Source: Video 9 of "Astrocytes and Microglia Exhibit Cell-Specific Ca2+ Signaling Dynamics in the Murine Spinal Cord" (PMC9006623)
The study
The authors record spontaneous calcium signals in astrocytes and microglia of the adult mouse spinal cord, in acute slices and in living mice through a chronic window, and compare cell types, regions and preparations.

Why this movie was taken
It is an example in vivo recording of microglia in dorsal white matter (WM), two days (d2) after laminectomy and window implantation. The mouse (CX3CR1-CreERT2 x Rosa26-GCaMP3, tamoxifen-induced, about 12-13 weeks old) is lightly anaesthetised with isoflurane. Microglia express the cytosolic calcium sensor GCaMP3 (brighter when calcium rises), which also shows cell shape. Two-photon imaging, 890 nm excitation, single panel. The signal is shown in false colour, apparently dark blue (low) through green to yellow-white (high); no colour key is given. The printed clock runs from 00:00 to 04:37 min over 125 frames, about 2.2 s apart if evenly spaced. Scale bar 20 µm.

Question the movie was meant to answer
What spontaneous calcium changes, if any, occur in white matter microglia at this time after surgery, where in the cells, how often, and how are they related in time across the field?

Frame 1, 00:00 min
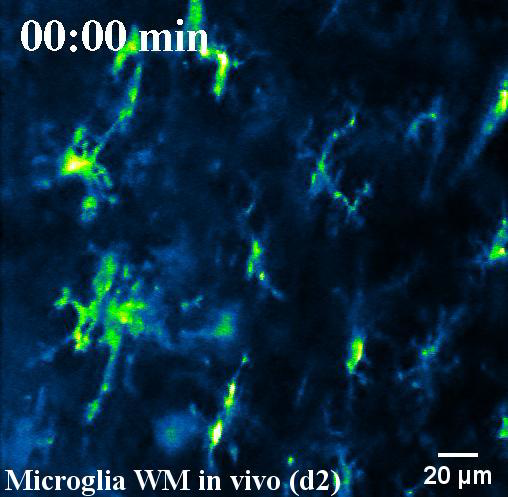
Microglia are the resident immune cells of the spinal cord, and here they sit among the myelinated axons of the dorsal white matter. Several bodies and processes share one steep, oblique axis, probably the run of the axon tracts, which confine cells to the gaps between fibres. From other work, microglia at rest show few calcium transients. ATP and other signals from damaged tissue can raise cytosolic calcium through P2Y receptors and release from the endoplasmic reticulum, or through P2X channels. The recording asks whether such rises occur spontaneously two days after surgery, and whether they stay within single processes, fill whole cells or coincide between neighbours.

The cells are not uniform. One large microglia has thick, stubby, bushy processes and another has a bright body with short branches, shapes compatible with a reaction to the laminectomy. Others are slender, with fine, sparse branches. The dim rounded profiles could be amoeboid cells or bodies slightly out of focus, and some labelled cells could be CX3CR1-expressing macrophages.

GCaMP3 is brightest in a few bodies and in bead-like swellings along one narrow cell. One frame cannot separate high calcium from more sensor or a thicker cell part, so these are only candidates for active sites.

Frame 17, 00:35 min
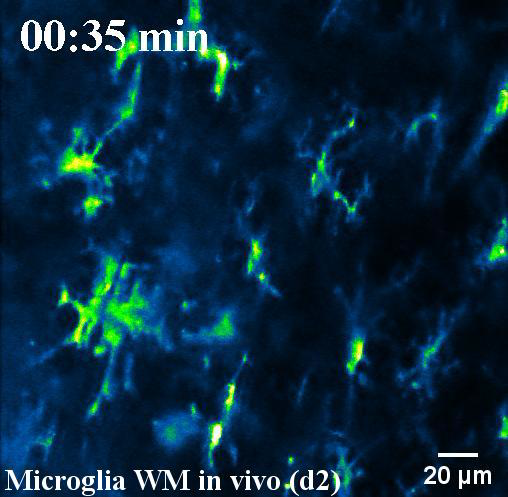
The white matter microglia stay at a nearly steady calcium level over these 35 seconds: no cell fills with a GCaMP3 rise and neighbours do not brighten together. The bead-like swellings on the narrow cell stay bright throughout, so they look more like thick or sensor-rich parts, or sustained calcium, than brief transients. The one candidate for a brief local event is a short, thin process below the large bushy microglia, whose tip is brighter at about 00:24 and mostly dim again by 00:29. Calcium confined to one process would fit that, but a single brief brightening is weak evidence.

The bright-bodied cell changes more slowly, and in two directions: from about 00:25 its body dims while the bulb below it brightens. A uniform calcium change would not do this; cytoplasm shifting between cell parts, local calcium in the bulb or a slight tilt of the tissue could.

The bushy cell's shape changes more than its calcium. Its central bright patch fades slightly, some upper branches become more distinct, and a small knob appears at its lower edge. Surveying microglia do rearrange processes by actin turnover within tens of seconds, so remodelling is plausible. However, several other cells also sharpen or change outline, so a small focus shift could contribute.

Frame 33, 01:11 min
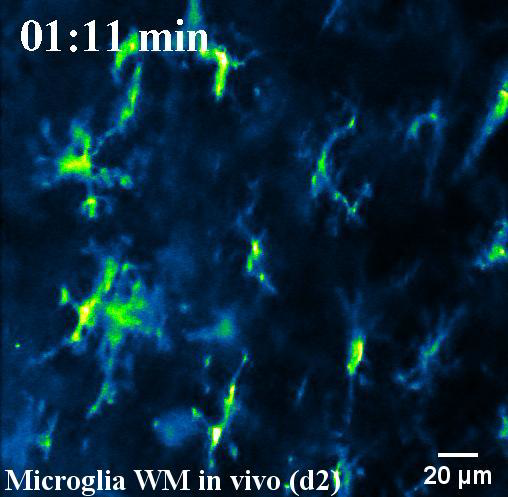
The microglia on the left side of the field keep remodelling, while no cell fills with a GCaMP3 rise and neighbours do not brighten together. In the bushy cell, two parallel branches close into one thicker strand, whose upper part brightens gradually over about 30 seconds. A slow local calcium rise could do this, but so could more sensor-filled cytoplasm in the focal volume as the branches merge. The knob noted earlier is gone and the long lower process dims.

The bright-bodied cell above it continues its opposite trends: its body dims until about 00:55, while the bulb below it peaks near 00:45 and then eases. It also shows a thin side branch whose end is bright at about 01:00, and by 01:11 a bulb lights up farther out. That bulb brightens within a few seconds where only a faint spot stood, while the older tip nearer the body is still there, so it is better read as a second tip brightening or coming into focus than as growth. Growth would also be too fast: microglial processes in spinal slices reached toward ATP at only about 1 µm/min (PMC2857828). The slender cells elsewhere barely change, which argues against a large focus shift of the whole field, though not a local one.

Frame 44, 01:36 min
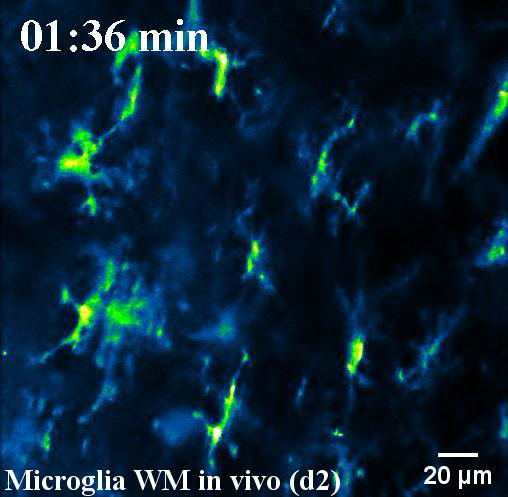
The white matter microglia now give better candidates for calcium signals in single processes, while their bodies stay nearly steady. The clearest is the tip of the side arm of one lower slender cell, beside a dim rounded profile. It brightens within about 4 seconds to 01:16, flickers at that level until about 01:31 and is dim again by 01:34, with little change of place. A short, isolated process between the two lower slender cells brightens at about 01:24 to 01:31 and is dim again by 01:36, without moving. The tip of a branched cell on the lower right and part of a cell at the lower edge brighten near 01:31, and a spot below the other slender cell at 01:36. Several of these sites are active within a few seconds of each other, but most of the field does not join in, so the rises look local, perhaps calcium entry or store release confined to a thin process. Most are only a few micrometres across, so tiny movements into focus could mimic them.

The bright-bodied cell still rearranges. The base of its branch toward the cell above brightens by 01:20, then an irregular loop forms beside the body while the opposite side branch and lower bulb fade. This fits process turnover, perhaps with cytoplasm redistributing, but sensor movement and calcium cannot be separated here. The bushy cell's merged strand fades except at its brightest spot, so its earlier brightening was not sustained.

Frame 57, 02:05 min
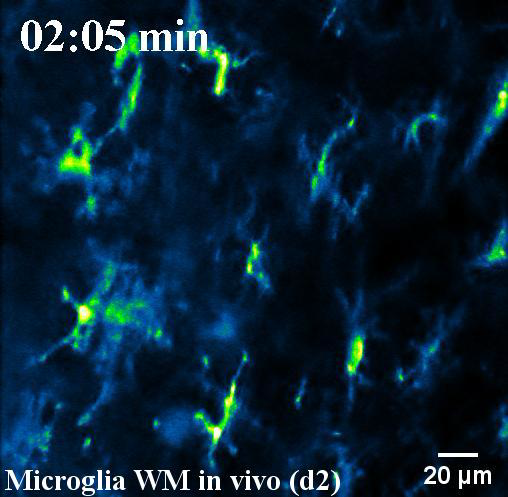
One slender microglia now produces the first calcium transient of a cell body. The lower slender cell without the side arm brightens across most of its body from about 01:40, peaks at 01:45 to 01:47 and is back near its earlier level by about 01:56. The body does not move, its processes above and below stay level, and the branched cell beside it does not brighten. Store release or entry limited to the soma would fit this better than a focus shift.

The bushy cell shows a slower local change. The node where its left-hand branches meet brightens by about 01:51 and stays bright to 02:05, while its upper strand and central patch fade. A uniform calcium rise would not produce these opposite trends. Local calcium elevation at the node could, as could cytoplasm shifting toward it. A small tip at the cell's right edge peaks near 02:00 and is dimmer by 02:05, a better match for a brief process transient.

At 02:05 the side arm of the other slender cell begins to brighten again, as does the isolated process between them, more weakly than before, suggesting recurrently active sites. However, several cells change outline in that same frame, so a focus shift could explain this apparent coincidence.

The bright-bodied cell's irregular loop becomes a clearer ring, and its lower bulb gains a thin side branch that is gone by 02:05, consistent with continuing process turnover.

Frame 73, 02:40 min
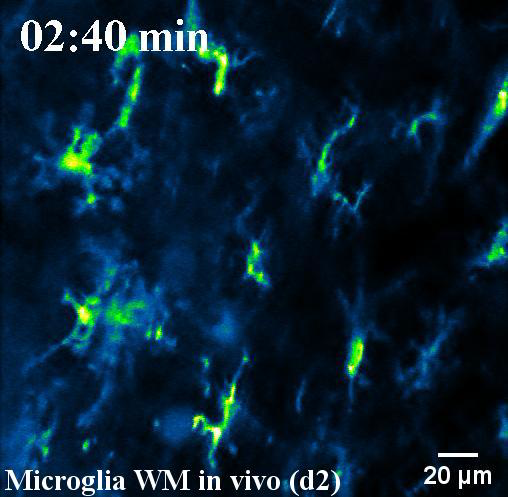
The white matter microglia give two sharper examples of brief local calcium rises. In the branched cell at lower right, a spot in its lower part jumps up within about 2 seconds near 02:09, peaks by 02:14, is weaker by 02:23 and gone by 02:40, while the rest of that cell does not rise with it. In the bushy cell, the right edge now shows two parallel tips about 4 µm apart. The outer one jumps within about 2 seconds at 02:36 and is already falling at 02:40, while the inner one hardly changes. Such a difference between close neighbours argues against a focus shift and favours calcium entry or store release within one tip. It is the tip that brightened near 02:00, so this site is active repeatedly.

The slender cell's side arm stays lit and curls into a hook, whose tip brightens further between 02:36 and 02:40. Remodelling and a calcium rise may both contribute. The isolated process is dim again. The bushy cell's node stays bright to about 02:23 then declines modestly, so any calcium elevation there is slow.

The bright-bodied cell extends a thin lower branch that is clearest near 02:23 and then fades, while its ring reshapes, continuing the turnover.

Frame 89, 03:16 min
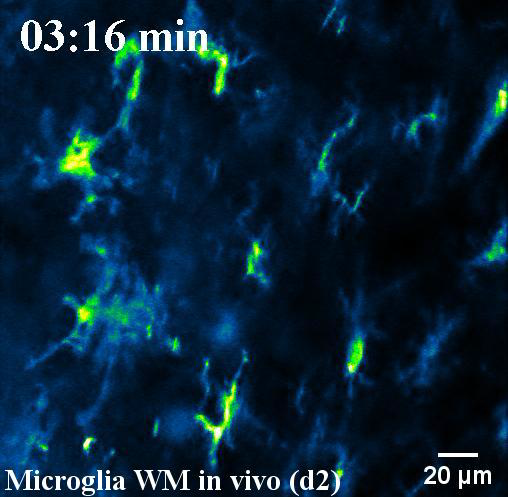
The white matter microglia now show a stronger candidate for a sustained calcium rise in a single process. Below the bushy cell, a small isolated profile, faintly visible since about 02:05, brightens from about 02:52, then stays among the brightest spots in the field to 03:16 while surrounding cells do not rise with it. Calcium entry or store release confined to that process would fit, but its outline also becomes arc-shaped, so movement into focus could contribute.

In the bushy cell, the outer edge tip brightens again near 02:47 and is dim by 02:54, its second rise within about 10 seconds of the first, while the inner tip stays level. Another tip, about 9 µm farther out, begins a gradual brightening. An upper branch brightens around 03:05 to 03:12, so these local changes remain unsynchronised. The slender cell with the earlier soma transient shows a smaller rise near 03:08, strongest at the lower end of its body.

The bright-bodied cell draws its loop in around a small gap by about 02:58, and its body gradually brightens. Arms fusing and cytoplasm filling in could explain both, with or without raised calcium; an engulfing cup is possible, but no cargo is visible. Its branch toward the cell above thickens, then thins by 03:16. The other slender cell's hook straightens, supporting remodelling.

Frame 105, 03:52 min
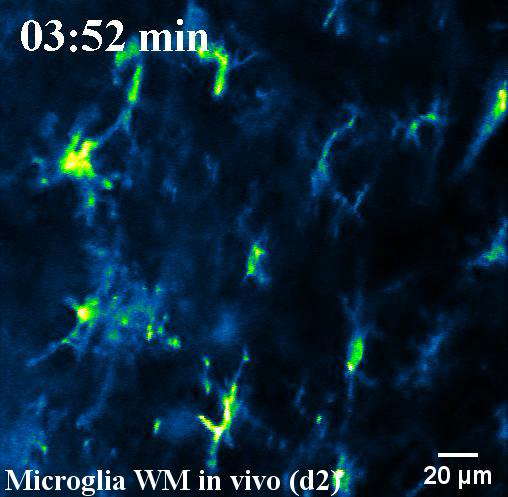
A slender white matter microglia gives the most abrupt process-wide calcium signal so far: its whole side arm brightens within about 2 seconds near 03:42, from base to tip and without changing outline, then declines slowly to 03:52. The rounded profile beside it and the other slender cell do not rise, so calcium entry or store release filling one arm fits well. The arm has been active before, which marks it as a recurrent site.

The rise below the bushy cell was transient: its arc-shaped profile shrinks and dims from 03:23 and is nearly gone by 03:41. Lasting roughly 40 seconds in all, it fits a slow calcium event in one process, with calcium then pumped out or back into stores, although retraction or drift out of focus remains possible. The outermost tip at the bushy cell's edge also peaks near 03:35 and falls by 03:39. A spot between the slender cells rises near 03:30 and again near 03:47, and a cell at the lower edge by 03:52. The rises remain scattered, with no field-wide synchrony.

The bright-bodied cell reopens its loop. The gap is still closed at 03:23, but by 03:34 it is a notch between two arms, which weakens the engulfing-cup idea and favours ruffling or process turnover. The bushy cell's node holds while its diffuse centre fades and breaks into separate spots, probably fine processes rearranging.

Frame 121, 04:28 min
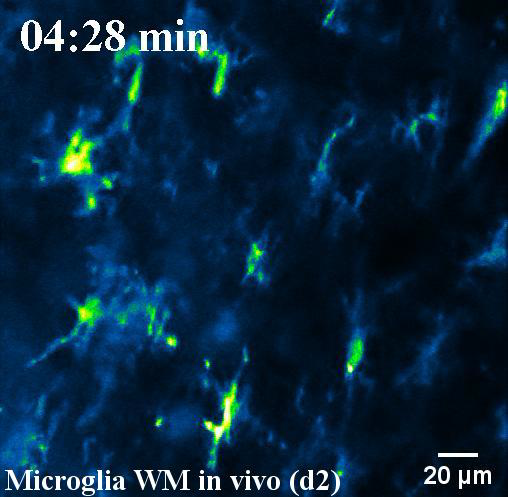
Separate process tips at the edge of the bushy microglia produce large calcium signals in turn. The inner of the two parallel tips flashes first, from about 03:53 to 03:58, while the outer one beside it changes little. The tip about 9 µm farther out, which was also bright near 03:35, then brightens from about 03:59, reaches its peak GCaMP3 signal near 04:18, is still bright at 04:21 and has fallen by 04:24 to 04:28. It moves by less than 2 µm, and the node and neighbouring tips do not follow it, so a focus shift of the whole cell is unlikely. Calcium entry or store release, followed by clearance, would fit. The tip also rounds up into a bulb, so gathering cytoplasm may add signal. Each tip seems to act as its own compartment.

The nearby slender cell's side arm dims by 04:08, shortens from about 12 to 8 µm since 03:46 and brightens again between 04:17 and 04:26 as a blunt stub. This is consistent with retraction accompanied by another calcium rise, though the same sensor packed into a shorter arm would also look brighter.

The bright-bodied cell's lower bulb rises modestly, peaking near 04:21. The spot between the slender cells and the cell at the lower edge have dimmed, so both were temporary. No whole-cell or synchronised rise appears.

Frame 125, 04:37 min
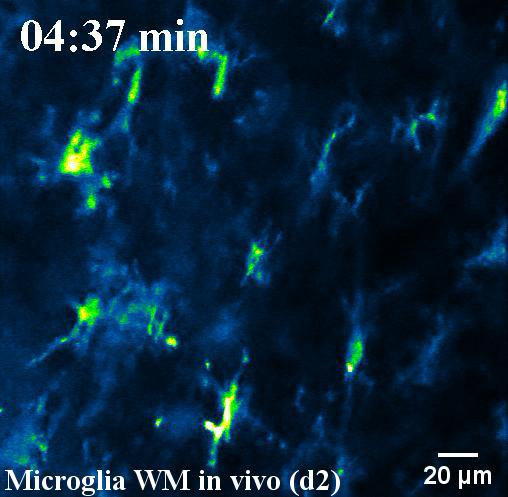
The white matter microglia end the recording with nearly steady bodies and no whole-cell or shared GCaMP3 rise in these last nine seconds. The slender cell's blunt side arm is not constant, however: it dims to about 04:33 and is bright again by 04:35 to 04:37 at almost the same length, a quick repeat that favours calcium over sensor packing. The bushy cell's bulb-shaped tip stays well above its earlier level, so calcium there may be clearing slowly, or the tip now simply holds more cytoplasm. The bright-bodied cell keeps the small gap between its arms, so its ruffling has slowed.

Over the whole movie, most candidate calcium rises are confined to single processes or tips, last from about 5 to 40 seconds and occur without field-wide synchrony; one slender cell also has a rise across its body at 01:45. Several sites are active more than once. Such local, uncoordinated activity suggests signals arising within or beside individual cell parts, not a wave recruiting neighbours. Several rises coincide with shape changes, so the true event count is uncertain. This movie cannot separate effects of surgery from those of isoflurane. In cortex, process calcium was higher soon after window surgery and rose further under isoflurane, while somatic calcium did not change with either (PMC7402678).

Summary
Microglia of the dorsal white matter survey their surroundings with motile processes, and cytosolic calcium can rise within one process, one tip or one cell body without involving the rest of the cell. Here, slender cells lie along a shared oblique axis, probably that of the axon tracts, while two cells on the left have bushier or thicker shapes. Most bodies stay nearly steady for 4.6 minutes, with one clear exception: a slender cell's body brightens for about 15 seconds around 01:45. Other candidate GCaMP3 rises are in processes. One slender cell's side arm is active at about 01:16–01:31, 02:36, 03:43, 04:21 and 04:37. Three tips at the bushy cell's edge brighten separately: the outer at 02:00, 02:36 and 02:47, the inner at 03:55, and one farther out at 03:35 and 04:18. An isolated process brightens near 01:29, a spot in the lower right branched cell near 02:14, and a profile below the bushy cell from about 02:54 to 03:30.

Shape changes are also conspicuous. The bright-bodied cell closes and reopens a loop (about 02:58–03:34), and the slender cell's side arm curls, straightens and shortens (02:05–04:37). The bushy cell's centre fades while its left node stays bright. Remodelling, calcium and slow axial drift may all contribute to these trends.

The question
The movie answers this largely. It suggests roughly two dozen candidate calcium rises at about a dozen sites in 4.6 minutes, lasting about 5 to 40 seconds. Nearly all are in processes and tips; one cell body is active, with a weaker repeat near 03:08. Some sites brighten within seconds of each other, but no more often than expected by chance for this many events, and only about 1% of the labelled area brightens at any one time. I saw no propagating wave, field-wide synchrony or rise filling a cell together with its processes. The best evidence is the soma transient at 01:45, because the body keeps its place and its processes stay level. Next are the side arm's jump at 03:43, with its outline unchanged, and the outer edge tip's jump at 02:36, while its neighbour about 4 µm away stays level. Shape change and focus still confound smaller events, and without a calcium-insensitive marker no rate is reliable. In resting cortex, only 4% of microglia showed a transient in 20 minutes (PMC5713335), but sensor, region, anaesthesia and counting of process events differ. One recording cannot show an effect of surgery.

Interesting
First, the slender cell's side arm keeps a reach of about 12–13 µm until its abrupt rise at 03:43, then shortens to about 7–8 µm by 04:37 with further rises. Calcium might help trigger retraction, or both might follow from contact: at 02:40 the arm's hooked tip lies against a dim rounded profile. Confidence is high for the order in time, low for the cause. A red cytosolic marker, volumetric imaging and local calcium uncaging would test it.

Second, three tips at the bushy cell's edge, about 4 to 13 µm apart, brighten at different times. Fine tips may be separate calcium compartments, or each may meet its own local signal. Confidence is good for the independence, low for the reason. Fast z-stacks with an ATP sensor would distinguish them.

Third, neighbouring cells drift differently: the bushy and lower right branched cells fade, the arm-bearing slender cell brightens, and the bright-bodied cell dims by 01:00 and recovers after 02:50. They could hold different slow calcium levels, or the tissue could tilt. The trend is clear, its cause uncertain. Ratiometric or lifetime calcium imaging with axial motion correction would separate these.

